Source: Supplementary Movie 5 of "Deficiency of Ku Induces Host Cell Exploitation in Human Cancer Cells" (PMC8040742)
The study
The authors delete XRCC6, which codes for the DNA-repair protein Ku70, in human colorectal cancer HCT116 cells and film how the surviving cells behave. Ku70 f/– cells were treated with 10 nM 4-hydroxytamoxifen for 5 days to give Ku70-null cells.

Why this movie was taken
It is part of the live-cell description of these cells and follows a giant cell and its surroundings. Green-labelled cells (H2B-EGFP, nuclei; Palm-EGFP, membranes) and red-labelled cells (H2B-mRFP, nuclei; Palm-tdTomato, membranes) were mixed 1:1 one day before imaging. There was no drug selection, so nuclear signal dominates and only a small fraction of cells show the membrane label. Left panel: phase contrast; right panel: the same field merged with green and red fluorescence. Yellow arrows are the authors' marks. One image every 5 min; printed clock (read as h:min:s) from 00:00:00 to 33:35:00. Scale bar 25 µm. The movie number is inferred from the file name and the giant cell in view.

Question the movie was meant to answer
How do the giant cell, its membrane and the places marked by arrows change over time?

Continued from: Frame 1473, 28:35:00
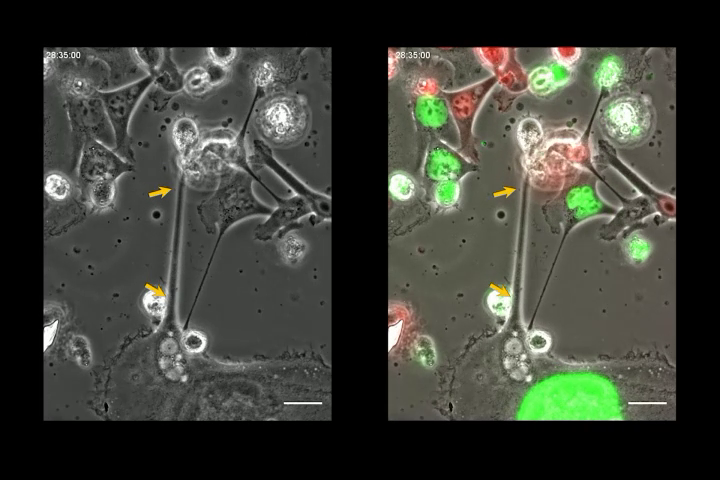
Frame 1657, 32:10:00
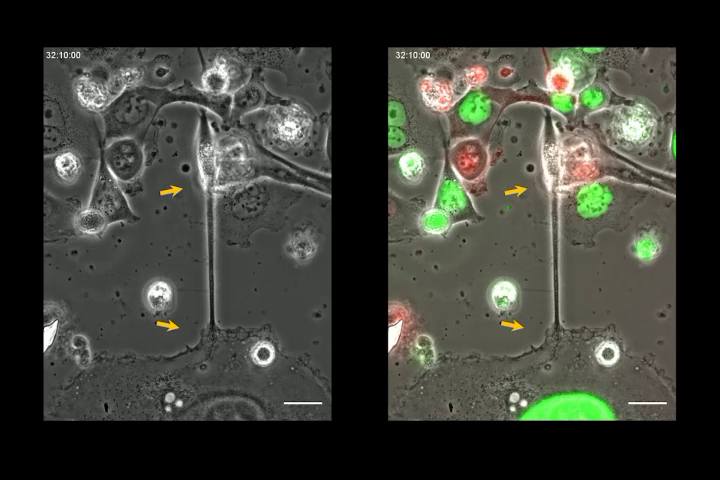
The giant cell thins its link again into a taut strand while its body sheet climbs back around the base. The broad stream persists until about 30:20, then narrows to roughly 3–4 µm. Its base slides about 25 µm sideways along the cell edge, turning from a curved cone into a sharp junction at the lower arrow, where a ruffled sheet advances about 20 µm from 31:00. Tension probably straightens the link as actin assembly refills the concave edge. The vacuoles end their inward journey beside the nucleus: three small ones remain within about 10 µm of it, the others perhaps having emptied or fused. The nucleus retreats about 14 µm.

The multilobed cell's anchoring thread is lost by about 29:35. The cell then sends a smooth-edged arm that touches or crosses the link at about 30:00–30:15 and withdraws by 30:20. The link stays taut throughout, so that cell is not needed for its tension. The pad elongates into a spindle whose tip reaches an arching mRFP-labelled cell, which may now pull or anchor it. Another mRFP-labelled cell crosses the remnant to the pad, but overlap prevents judging fusion and the link remains without clear mRFP.

In the upper cluster, the divided EGFP-labelled cell spreads as paired nuclei that move apart, as daughters would.

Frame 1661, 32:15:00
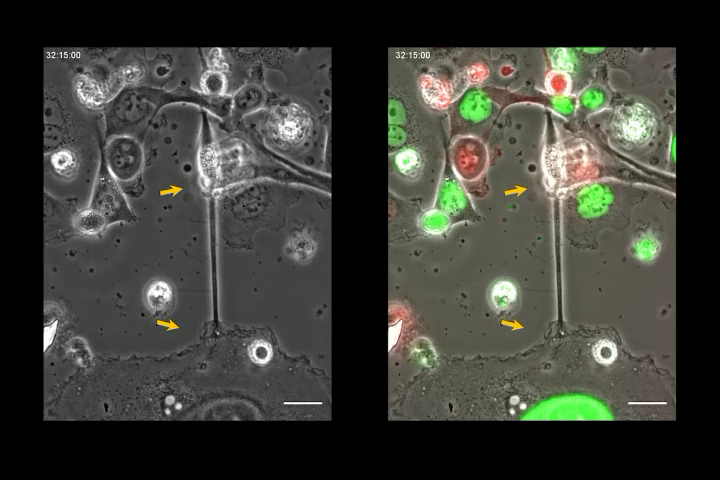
The giant cell keeps its link under tension over these five minutes and shows no new bulk transfer. The link stays straight and about 3–4 µm wide while shifting sideways by roughly 2 µm, and its base moves with it along the ruffled sheet. The sheet's folds rearrange without a clear further advance, and the nucleus barely moves, so the small shift probably reflects local sliding or traction at the base.

The pad's tip still touches the arching cell. At its other end, near the upper arrow, small bright knobs appear where the pad meets the link, probably blebs or gathered membrane, though the overlapping mRFP-labelled cell could own them. The link still shows no clear mRFP.

The arching cell's reddish cytoplasm, perhaps carrying Palm-tdTomato, now lies beside an EGFP nucleus, which could look like one double-labelled cell. Superposition is more likely: until about 31:25 that nucleus sat apart in its own unlabelled cytoplasm, and slender reddish processes join the arch to a cell with an mRFP nucleus. Fusion is therefore not supported here.

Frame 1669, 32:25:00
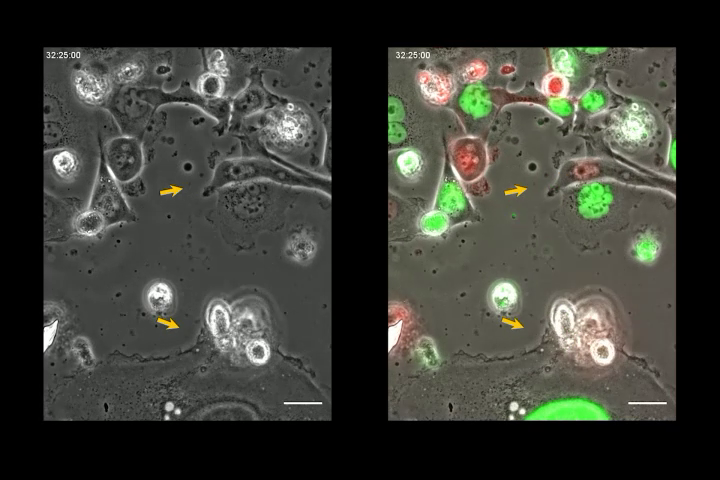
The giant cell's pad loses its hold on the arching cell, and the tensed link recoils, hauling the pad back to the body. The pad covers roughly 75 µm in the first five minutes and about 25 µm in the next, while the link shortens from some 85 µm to a thick stub and then disappears beneath it. This fits released elastic tension plus actomyosin contraction once adhesion at the tip fails. The link stayed strong enough to retrieve the pad, which argues against my pinching-off idea. The pad rounds into a smooth oval at the giant's edge, but whether its cytoplasm has been reabsorbed is not visible.

The mRFP-labelled remnant travels with it, so it adheres to the pad or link. The spread cell with an mRFP nucleus, the multilobed cell and the arching cell stay behind, showing that the crossing cell was separate and that contact with the arching cell was reversible. The mRFP now over the giant's edge is the overlying remnant; uptake remains unproven.

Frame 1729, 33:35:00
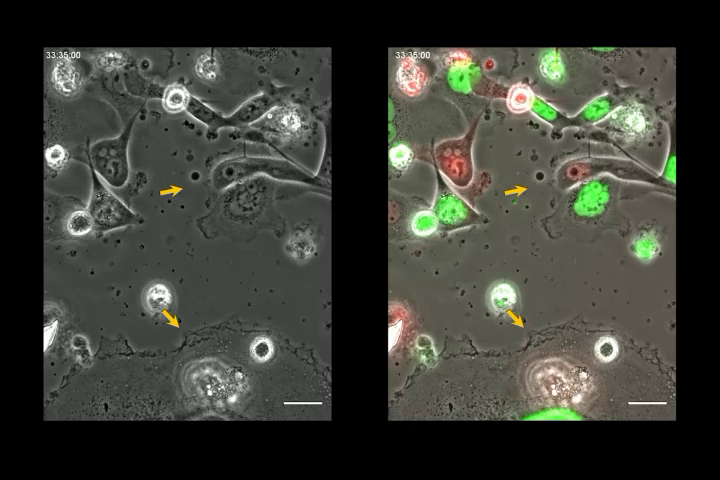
The giant cell takes its retrieved extension back over its body, then spreads a new front where the link used to be. The pad loses its smooth oval outline by 32:35, and a granular, concentrically folded mass moves about 40 µm inward, mostly by 33:00. This fits reabsorption, with rearward actin flow probably carrying attached membrane inward, since a round cell at the edge stays put. From about 32:50, a ruffled sheet advances roughly 20 µm past the lower arrow, consistent with renewed actin assembly. The nucleus withdraws slightly.

The mass keeps a faint mRFP tint, matching the remnant; whether it lies on the surface or has been engulfed cannot be told, and no mRFP spreads into surrounding cytoplasm.

The spread mRFP-labelled cell tapers but survives independently. The arching cell retracts part of its reddish process. From about 33:00 the edge of its reddish cytoplasm cuts across the neighbouring EGFP nucleus and covers only part of it, as expected when one cell lies over or under another, so a double-labelled, fused cell remains unsupported.

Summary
The giant Ku70-null cell is one enormous, attached cell that keeps moving without dividing. From about 19:00 its EGFP mass matches a single rounded nucleus at least 60 µm across, probably from repeated genome duplication without division. The body and its extensions act semi-independently: actin probably drives ruffled sheets, while contraction draws others in. Phase-bright vesicles form in the ruffles at the arrowed edge (00:20–02:00) and move inward. By 07:50 the retreating body had drawn its front into a stalk with a tethered fan, which thinned to strands by 09:35. The arm refilled around 12:35, soon after a field-wide loss of focus, and the body flattened by 16:05. Vacuoles grew at the tips, and from 20:15 a cluster gathered at the stalk base. The side arm recoiled at 22:50–22:55, leaving one link that alternately thinned and filled; a cytoplasmic packet travelled outward to the pad by 26:45. At 32:15–32:25 the pad detached, and the link recoiled. The retrieved material then moved inward, and a new front advanced by 33:35. Nearby, an mRFP-labelled cell swelled and ruptured by 06:15, leaving a clinging remnant.

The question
The movie answers this in large part. The giant survives and continually remodels its membrane. Arrowed sites change from a ruffled, vesicle-forming sheet (00:00–02:00) to a bare arm (09:35), vacuole-filled lobes and a spread pad (12:20–21:10), and a taut link (27:00). After retraction (32:25), the upper arrow marks empty substrate and the lower one a ruffled edge (33:35). Vacuoles appear at the tips and most end up nearer the body, by passage along the stalk and by collapse of the arm; three lie within about 10 µm of the nucleus at 32:10. They hold no visible H2B-EGFP, so they are not chromatin-filled micronuclei. Traffic is not one-way, because one vacuole-bearing packet moves outward. The link is retrievable and the pad does not pinch off. The nucleus shifts but shows no visible division. Transfer or fusion is not shown: the mRFP-labelled remnant ends over the giant, on its surface or inside, without visible mRFP spread, and an apparently double-labelled neighbour is best explained by overlap. Green-labelled partners cannot reveal exchange. Chromosomes and ploidy are not resolved.

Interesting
1. Vacuoles form at ruffled tips, enlarge to about 8 µm, gather at the stalk base and later dwindle beside the nucleus (00:20–32:10). Macropinosomes are the likeliest identity; in colorectal cancer lines a drug that stimulates macropinocytosis fills cells with similar phase-lucent vacuoles (PMC6169148). The behaviour is clear, the identity a guess. Fluorescent dextran, LAMP1 or Rab markers, and macropinocytosis or PIKfyve perturbation would test it; a DNA dye would check for chromatin.

2. The link carries a cytoplasmic packet outward, yet recoils within minutes when the tip releases (26:05–26:45; 32:15–32:25), as the side arm did at 22:50–22:55. It may serve as both conduit and elastic tether. I am confident of transport and recoil, less so of mechanism. Laser cutting, live actin and microtubule imaging, and myosin II or microtubule inhibitors would separate the forces.

3. A round EGFP-labelled cell separates its EGFP into masses, furrows into two bodies, then rejoins as one spread cell with a multilobed nucleus that survives to the end (16:00–33:35). Failed cytokinesis fits best and could be an early step toward giant cells. Confidence is moderate to high; refusion of daughters remains possible. Confocal time-lapse of chromosomes, tubulin and membrane, with later DNA-content measurement, would decide.

